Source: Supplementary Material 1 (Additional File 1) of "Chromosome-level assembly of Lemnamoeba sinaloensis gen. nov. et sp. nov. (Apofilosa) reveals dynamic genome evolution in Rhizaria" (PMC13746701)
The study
The authors formally describe and name this single-celled rhizarian amoeba, isolated in 2000 from the gills of a finescale triggerfish caught off Mazatlán, Mexico. They combine light and electron microscopy with sequencing of its nuclear and mitochondrial genomes, and place it in a tree of related organisms.

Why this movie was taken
It is part of the morphological description, recording live cells. The amoebae were grown on seawater agar with two co-isolated rod-shaped bacteria, then washed off and concentrated for microscopy. There is no experimental treatment. It is a single grey-scale field of untagged cells in transmitted light; the paper's light microscopy used hanging drops and differential interference contrast (DIC), though the optics of this clip are not stated separately. Videos were taken at 1000x magnification. Scale bar 10 µm. No clock is printed, and the frame interval and total duration are not stated.

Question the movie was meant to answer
What shapes do the living cells take, and how, if at all, do their outline, surface extensions and position change over time?

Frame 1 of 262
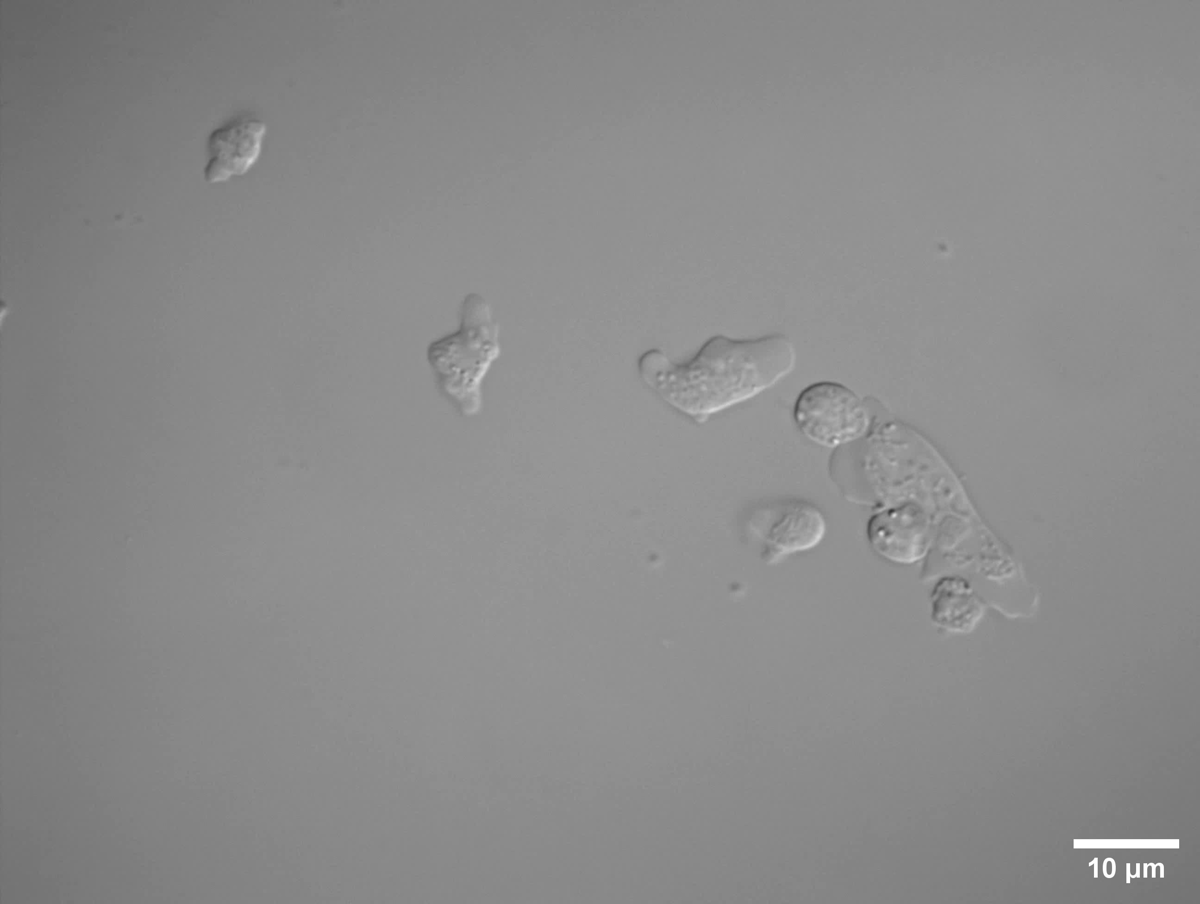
These are single-celled, wall-less rhizarian amoebae that eat bacteria, so each cell's outline reflects its cortex, its internal pressure and its grip on the surface. In other amoebae, actin-rich protrusions or pressure-driven blebs carry the front forward [PMC13598255], while the rear retracts. Strain M6MM probably uses related machinery, but nothing here labels it. The movie asks which shapes unperturbed cells adopt and whether they remodel their outlines and travel.

At the outset the population is already diverse. The central amoeba, about 15 µm long, is spread and elongated, its granular cytoplasm giving way to a broad, smooth, clear lobe at one end and a small rounded knob at the other. That separation resembles the hyaline, organelle-poor zone of an extending pseudopod, though one frame cannot say which end leads. Its neighbour carries blunt projections at both ends, whereas many rhizarians have thread-like or networked pseudopodia [PMC6133090]; none are resolved here. A small cell below is oval with a faint side lobe. Three cells are compact: two nearly spherical, about 6–7 µm across, and a third rough and granular, about 5 µm across. They lie against a large flattened mass with clear margins. The mass could be more than one amoeba, but only one rounded, clear body about 3 µm across, probably a nucleus, shows in it. The compact cells could be weakly attached, recovering from washing, preparing to divide or encysting; their later behaviour may help distinguish these.

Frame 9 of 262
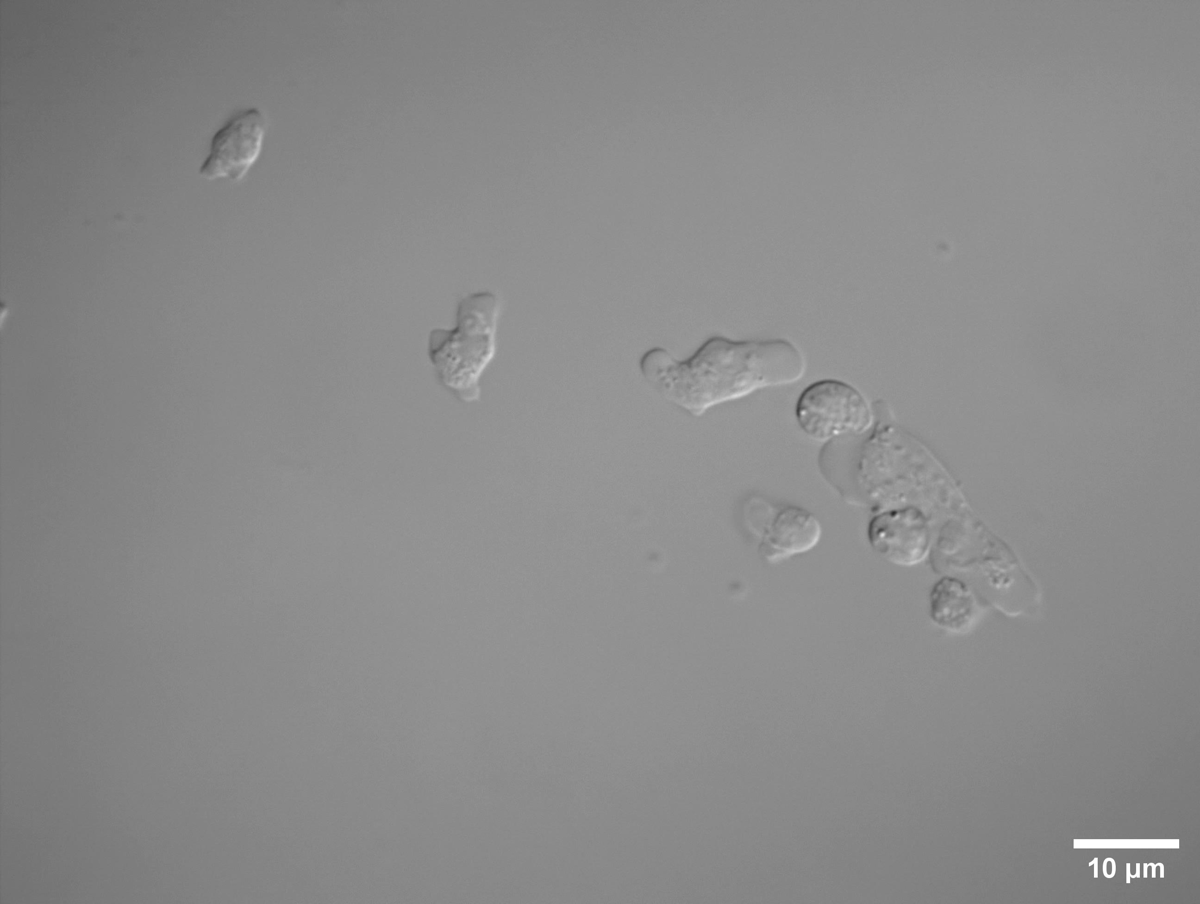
The amoebae are remodelling by pushing out broad, clear lobes, and protrusion is not yet matched by whole-cell travel. The central amoeba's clear lobe advances about 1 µm while its opposite knob stays put, so the cell lengthens; this lobe is the growing end, which the first frame could not show. Nearby particles hold their positions, arguing against drift. The lobe stays smooth and largely granule-free, consistent with an actin-rich hyaline zone or pressure-driven cytoplasmic flow, though neither is labelled.

Its neighbour redistributes more strongly: one projection widens as cytoplasm enters it, the opposite projection shortens by roughly 1 µm, and a small clear bulge appears on its flank. Such coupled extension and retraction could begin a displacement. In the flattened mass, a clear lobe spreads outward, and a curved internal boundary sharpens beside the rounded body that is probably a nucleus. That boundary could be two cells overlapping or the edge of the granular cytoplasm in one cell; the lack of a second nucleus-like body leans toward one cell. The compact cells change little, so their state remains unresolved.

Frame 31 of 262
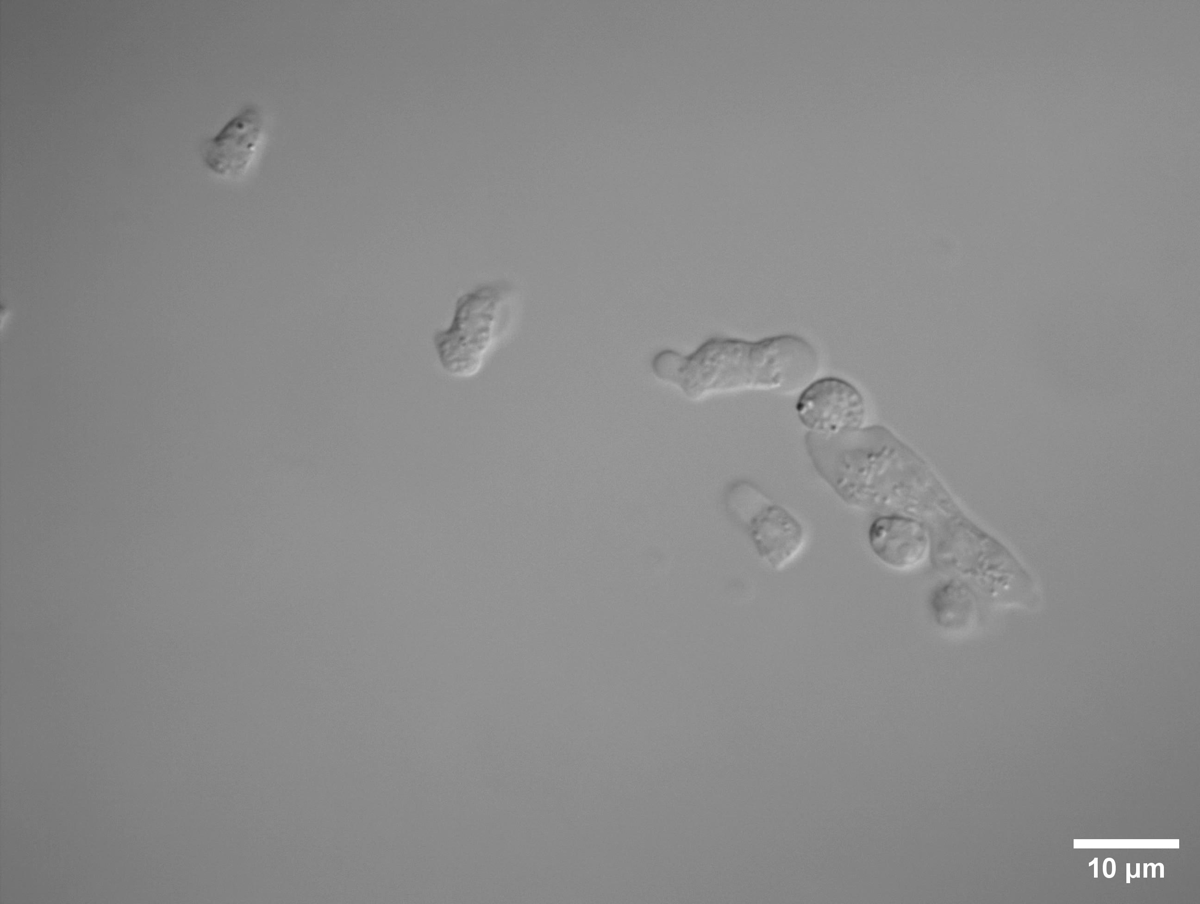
Protrusion is now being converted into travel. The central amoeba's clear front advances a little over 1 µm to the edge of the round cell, granular cytoplasm flows into the lobe behind a persistent clear cap, and the rear knob moves forward about 1 µm while narrowing at its neck. This front-rear coupling probably reflects rear detachment and cortical contraction driving cytoplasm forward.

Its neighbour withdraws the lower projection by about 2 µm, loses the flank bulge and spreads a thin, clear margin at the opposite end. The small cell below changes from a rounded body with a side lobe into a streamlined form, its body following the lobe by 1–2 µm.

The flattened mass extends its clear lobe about 1 µm while resorbing a small projection beside the round cell. Its internal boundary fades, but a slight focus shift could hide it; a waist between two granule-rich regions still permits two cells. The round cells remain spherical and essentially in place.

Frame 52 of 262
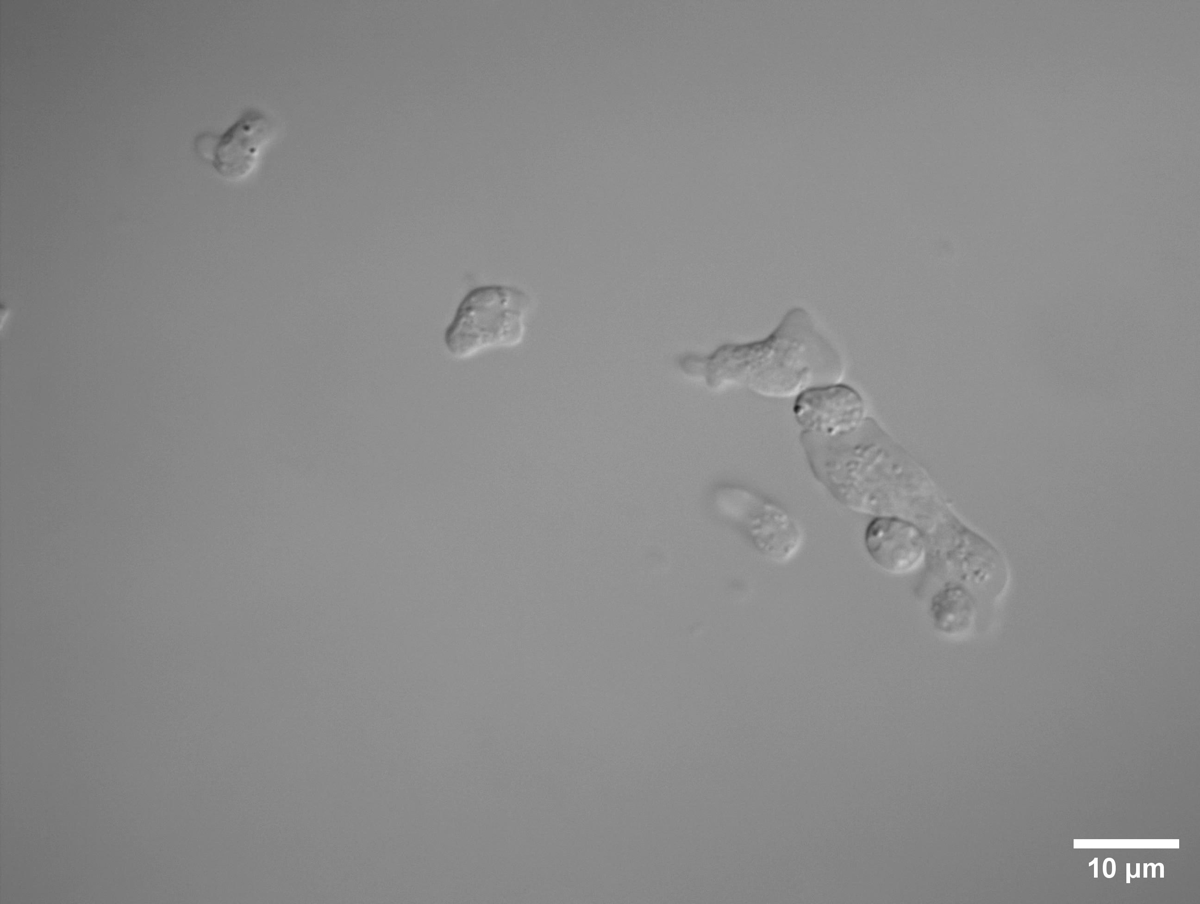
The central amoeba is steering as it crawls. Its clear front broadens into a triangular fan that extends about 3 µm away from the adjoining round cell as well as about 2 µm forward. Granular cytoplasm fills in behind, and the rear knob is drawn up about 2.5 µm and thins. Contact probably biases protrusion toward the free margin, though spontaneous turning would look similar. The round cell flattens where the amoeba meets it, so it is deformable, which argues against a rigid cyst wall.

The neighbour hauls in its tail by roughly 2 µm and spreads into a compact, angular form. The most distant cell pushes a smooth, granule-free bulge from its flank, consistent with pressure-driven blebbing or early pseudopod growth. The small cell lengthens its lobe while its pointed rear rounds up. That lobe blurs together with the particles lying on the substrate, so it is more likely thin and low than lifted.

The flattened mass withdraws its pointed lower end by about 3 µm into a rounded margin while its upper half changes little. Its rounded clear body, probably the nucleus, blurs but seems to shift from the lower half up to the waist. A rear retracting as the nucleus moves forward would suit one amoeba better than two overlapping ones.

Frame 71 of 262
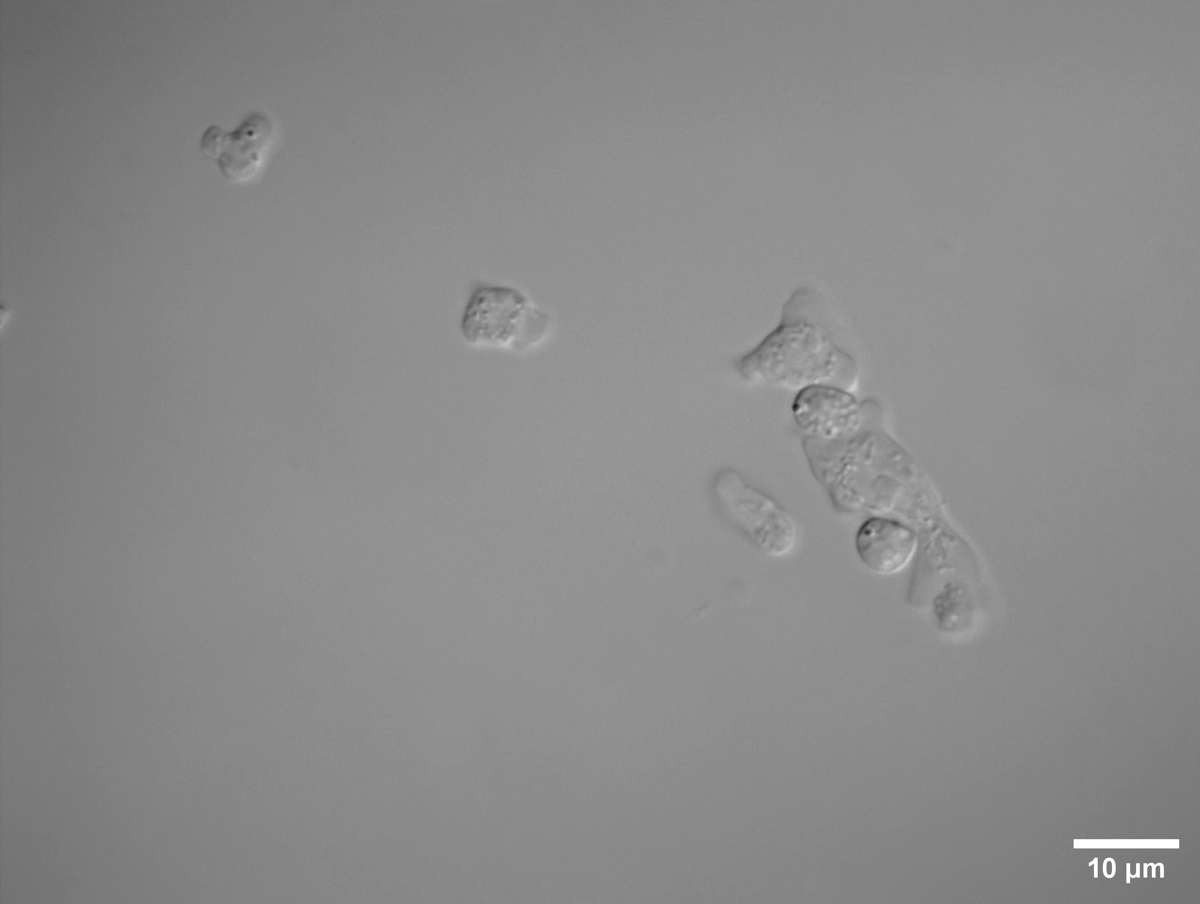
The central amoeba is completing a crawling step: its rear catches up as its front divides. The knob is drawn in steadily by about 5 µm and merges into a tapered corner, while the leading lobe gains only about 2 µm, so the cell shortens into a compact triangle. Rear contraction and release probably drive the granular cytoplasm forward. A second clear lobe persists beside the round cell, so contact has not abolished protrusion there, weakening my contact-steering suggestion.

The neighbour now travels too, pushing out a granule-free lobe as its rear follows by about 1 µm. The small cell's lobe receives granules, supporting a true pseudopod. The distant cell's bulge draws in slightly and gains texture, probably through cytoplasmic entry or cortical rebuilding.

The flattened mass is carrying its contents upward as one cell would. The rounded body, probably its nucleus, leaves the waist and moves 4–5 µm into the upper half; granules follow toward the waist, the lower part narrows and a new lobe grows past the upper round cell. Cytoplasm that passes freely through the waist argues for a single amoeba. The lower round cell shifts about 1 µm, probably pushed by the narrowing mass that flanks it.

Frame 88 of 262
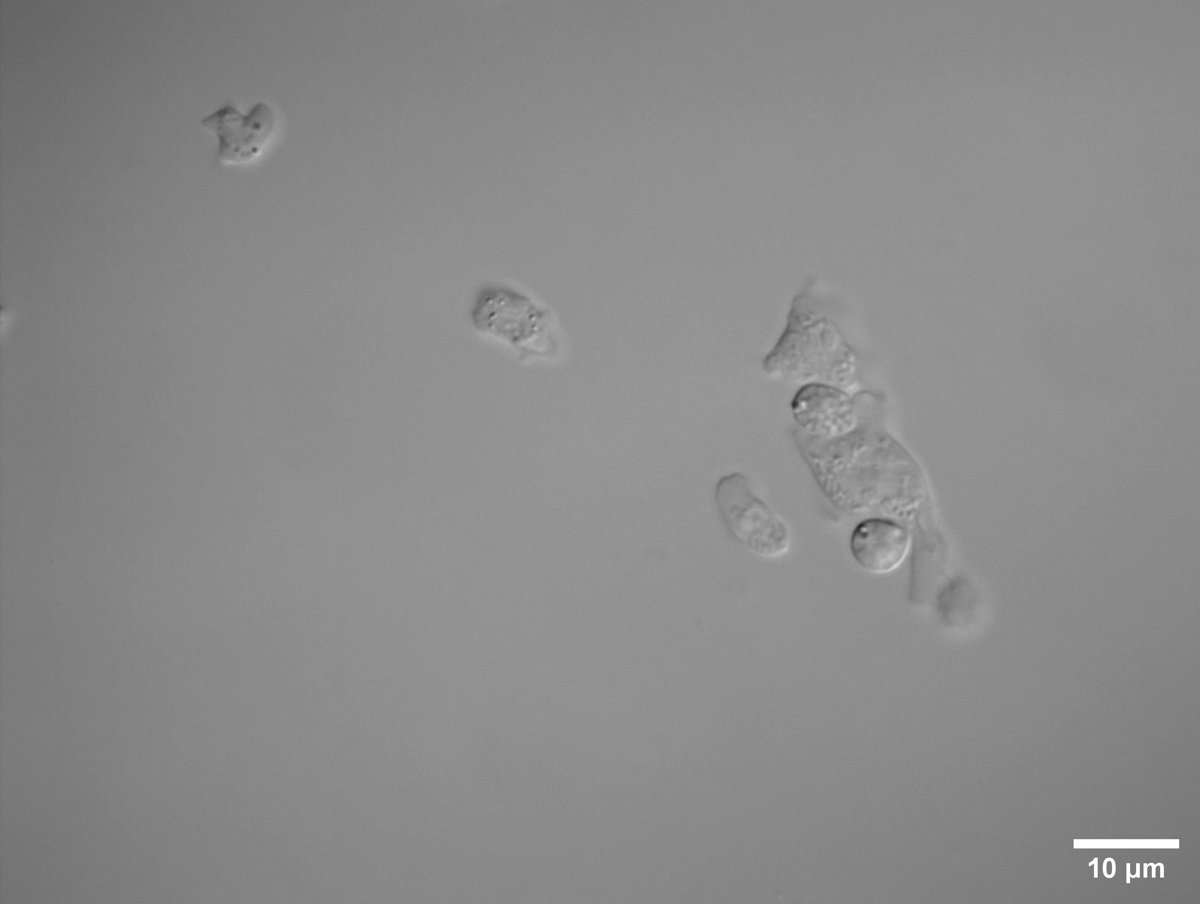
The flattened mass is redistributing its contents toward the upper round cell. Granules clear from the waist and collect in the broad upper part around the probable nucleus, while the lower flank draws in by about 2–3 µm and leaves a thin, clear strip. This looks like one amoeba contracting its tail, much as the central cell did earlier. The strip reaches to the rough, granular compact cell that has lain beside this end since the start. That cell blurs, but so do the particles on the substrate, so the focus has moved rather than the cell lifting. The lower round cell, caught between the strip and the body, is displaced by almost another 1 µm.

The central amoeba's rear corner follows by another 2.5 µm while its tip gains under 1 µm and tapers. Granules enter the lobe beside the round cell, so that protrusion is being used rather than abandoned.

The neighbour's smooth lobe becomes angular and creased as the cell creeps about 1 µm, perhaps through local adhesion or folding. The distant cell's rounded bulge sharpens into a point while its opposite end withdraws nearly 2 µm, consistent with cortical rebuilding. The small cell's lobe clears again without advancing: protrusion has stalled.

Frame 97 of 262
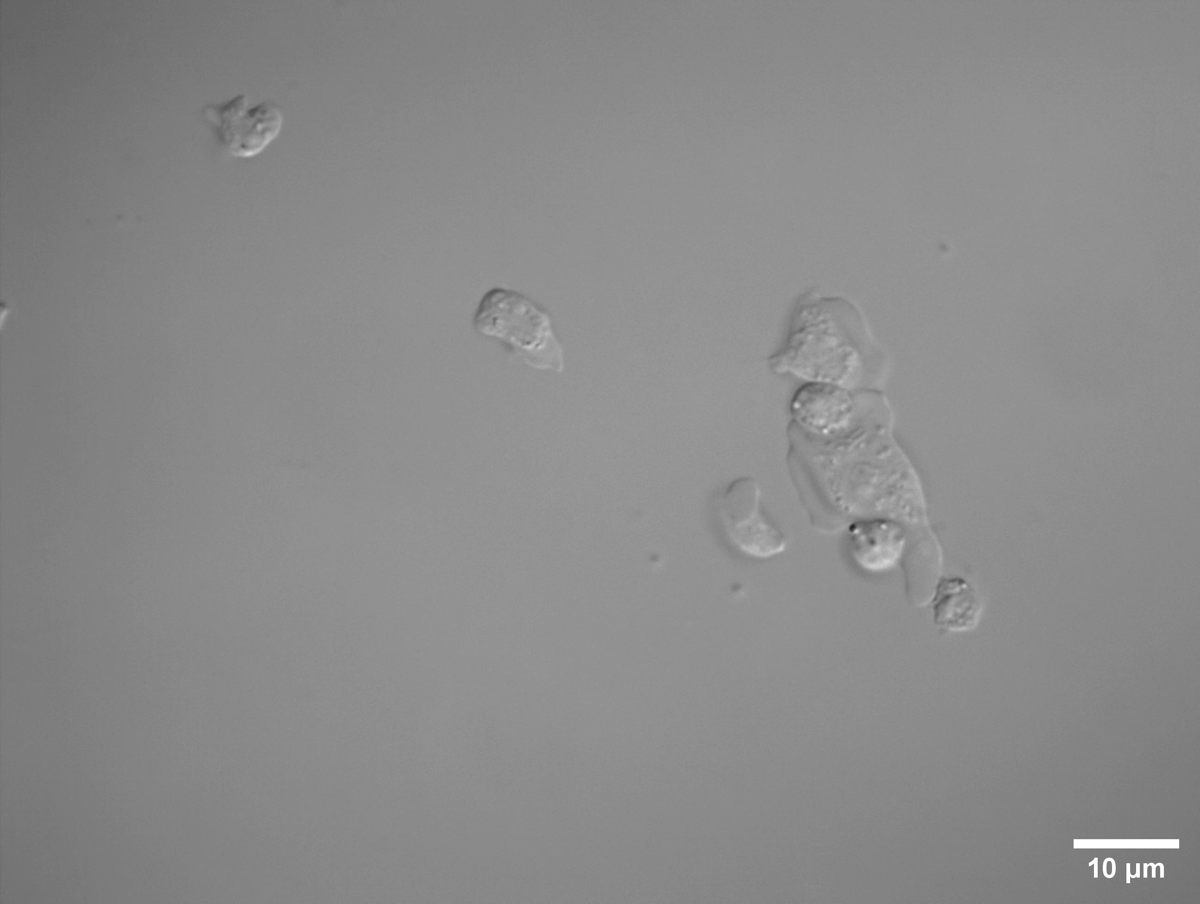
The amoebae are revealed as thinner and more widely spread than they seemed: the focal plane shifts toward the substrate, bringing clear margins into view, so their sudden appearance is not growth. The central amoeba's granular body sits inside a broad hyaline sheet, whose edge then rounds into an arc as the pointed tip shrinks. That is probably a change from a narrow, spike-like front to a wide, actin-rich one.

The flattened mass has a clear veil along its flank, and the rounded body now in its upper part, about 3 µm across, is again distinct and is probably its nucleus. Only one is seen, which favours a single amoeba, though a vacuole could look similar. The granular compact cell at the tip of the strip comes into focus with a rough edge, clearly separate from the strip's smooth, rounded end.

The small cell's lobe becomes sharply set off from its granular body, so cytoplasm still is not filling it. The neighbour's clear end becomes a flat, pointed fan, gaining up to 1 µm.

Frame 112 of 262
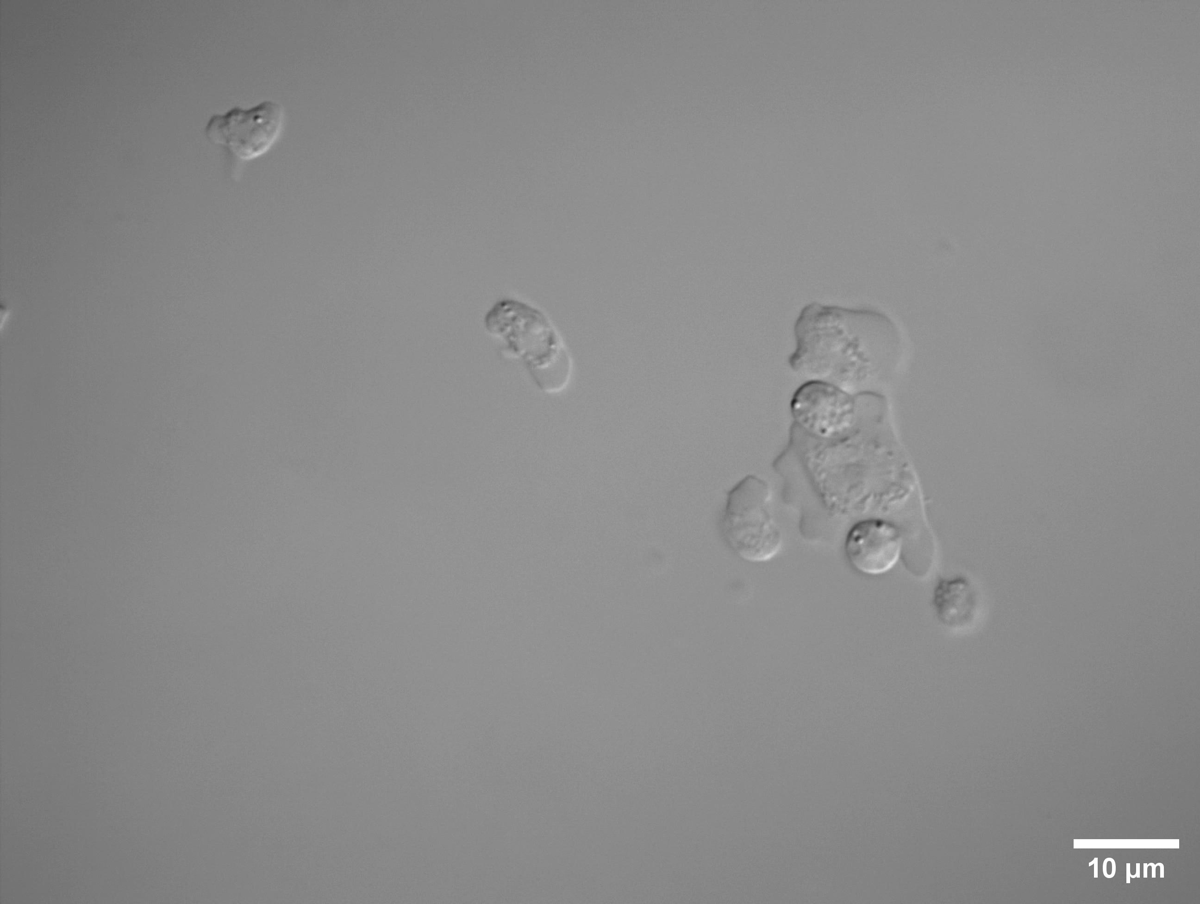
The amoebae keep coupling broad hyaline fronts to retracting rears. The neighbour shows this best: its pointed fan rounds into a smooth cap that advances about 2 µm, while its rear follows by roughly 1 µm. The cap stays granule-free behind a curved boundary, probably an actin-dense cortex that excludes organelles. The central amoeba widens its clear sheet by about 1–2 µm on the side away from its pointed rear corner, which it pulls in by a similar distance.

The flattened mass withdraws its terminal strip by about 2.5 µm and spreads its flank veil toward the small cell. The granular compact cell stays put as the gap widens, so the strip had only been touching it. The small cell turns its clear, still granule-free lobe toward the approaching veil, and its pointed corner is drawn in and rounded; granules stop at the base of the lobe, so the stalled protrusion has not yet filled. The distant cell resorbs its upper point and shows a faint, narrow process below, which could be a fine pseudopod or a retraction fibre. The round cells keep their shape, the lower one having shifted by about another 0.5 µm.

